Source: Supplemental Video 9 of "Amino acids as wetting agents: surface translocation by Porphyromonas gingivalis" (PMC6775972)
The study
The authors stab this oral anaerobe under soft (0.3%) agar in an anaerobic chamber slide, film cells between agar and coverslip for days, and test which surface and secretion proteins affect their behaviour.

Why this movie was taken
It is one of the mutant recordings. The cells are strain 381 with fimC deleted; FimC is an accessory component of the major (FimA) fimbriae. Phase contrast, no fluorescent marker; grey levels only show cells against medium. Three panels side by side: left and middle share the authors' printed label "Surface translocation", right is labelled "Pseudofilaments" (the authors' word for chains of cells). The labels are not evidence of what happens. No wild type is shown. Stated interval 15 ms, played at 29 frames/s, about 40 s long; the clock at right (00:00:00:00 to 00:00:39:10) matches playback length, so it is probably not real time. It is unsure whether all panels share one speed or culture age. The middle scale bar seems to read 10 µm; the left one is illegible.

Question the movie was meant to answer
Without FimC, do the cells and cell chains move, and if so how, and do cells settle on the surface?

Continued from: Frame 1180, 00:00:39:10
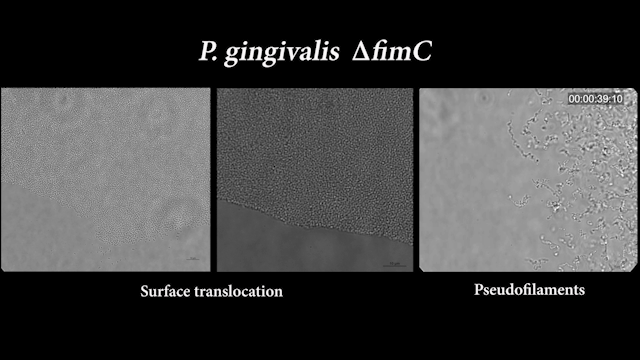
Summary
*P. gingivalis* has no flagella, so cells between agar and glass can be displaced by growth pressure, liquid spreading, Brownian motion or a surface-based mechanism. The cells without FimC began in three states: a dense sheet with a sharp border and separate cells just beyond it (left), scattered specks (middle) and joined chains and clumps (right). By 00:00:00:28 one free cell in the middle field had shifted about 8 µm, and by 00:00:02:04 other loose cells wandered in different directions while some specks stayed fixed. From about 00:00:02:04 a packed sheet entered that field and advanced until the end, about 2 µm per playback second (if the bar is 10 µm). Larger steps near 00:00:08:12 and 00:00:31:06 coincide with contrast changes and are probably refocusing or recording breaks. The apparent retreat near 00:00:34:00 was almost certainly the stage being moved. Edge bumps came and went, no raft or single cell broke away, and packing never visibly thinned. Inner cells moved outward at nearly the front's speed. The left border did not advance, but its cells jostled and the separate cells beyond it wandered a cell length or two. The chains only flexed and straightened slightly.

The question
Partly answered. Cells without FimC do move, in three ways: as a sheet filling the middle field (00:00:02:04–00:00:29:12), as loose single cells wandering there early on, and as jostling in the left sheet. Antibiotic-treated cells in the same study keep their pattern almost unchanged, so the jostling probably belongs to live cells. The sheet's drive is unresolved. Each image is held about nine frames; at 15 ms per image the front would travel some 40 µm/s and loose cells a couple of hundred µm/s. The middle panel is therefore probably time-lapse, as in the study's wild-type spreading recording (labelled 5 min), and growth pressure from a larger colony is possible. Liquid spreading and contact-dependent active movement also fit. Chains persist without FimC but are nearly rigid, whereas wild-type chains rearrange from image to image; this suggests a wriggling defect if the two recordings share a time scale. Stable settlement is not demonstrated: the fixed specks could be cells or debris. The left recording repeats from 00:00:19:02, so its still border was followed for only half the playback. Without wild type at matching age, FimC's contribution to spreading cannot be judged.

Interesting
1. Inner cells keep pace with the front, lagging by at most 10 to 15% across the visible strip, and the pace stays nearly constant as the strip deepens (00:00:12:18–00:00:29:12). The drive is probably a large hidden colony, a liquid film, or the whole crowd, not the edge alone. Confidence in the motion is good, in the cause low. Test: time-stamped imaging of whole colonies with fluid tracer beads, with and without growth blocked.

2. Cells move outward together yet change neighbours: the pattern travels with the sheet but is largely lost within four to six images, about 3 µm of advance. Cell-sized edge bumps also vanish while a broader shoulder persists (00:00:26:18–00:00:29:12). The crowd thus behaves like a dense fluid whose edge is smoothed by neighbours or film surface tension. Confidence is moderate. Test: sparse fluorescent cells in the sheet, with surfactant added, and in mutants lacking FimA.

3. The advancing crowd shows no long chains, while linked cells elsewhere barely move. In other work *fimC* mutants lose clumping (PMC3647041), so the chains may be cells that failed to separate, held by agar or glass. Confidence is low. Test: film mutant and wild-type chains in one chamber at one known interval, with membrane and DNA stains to separate incomplete division from adhesion.

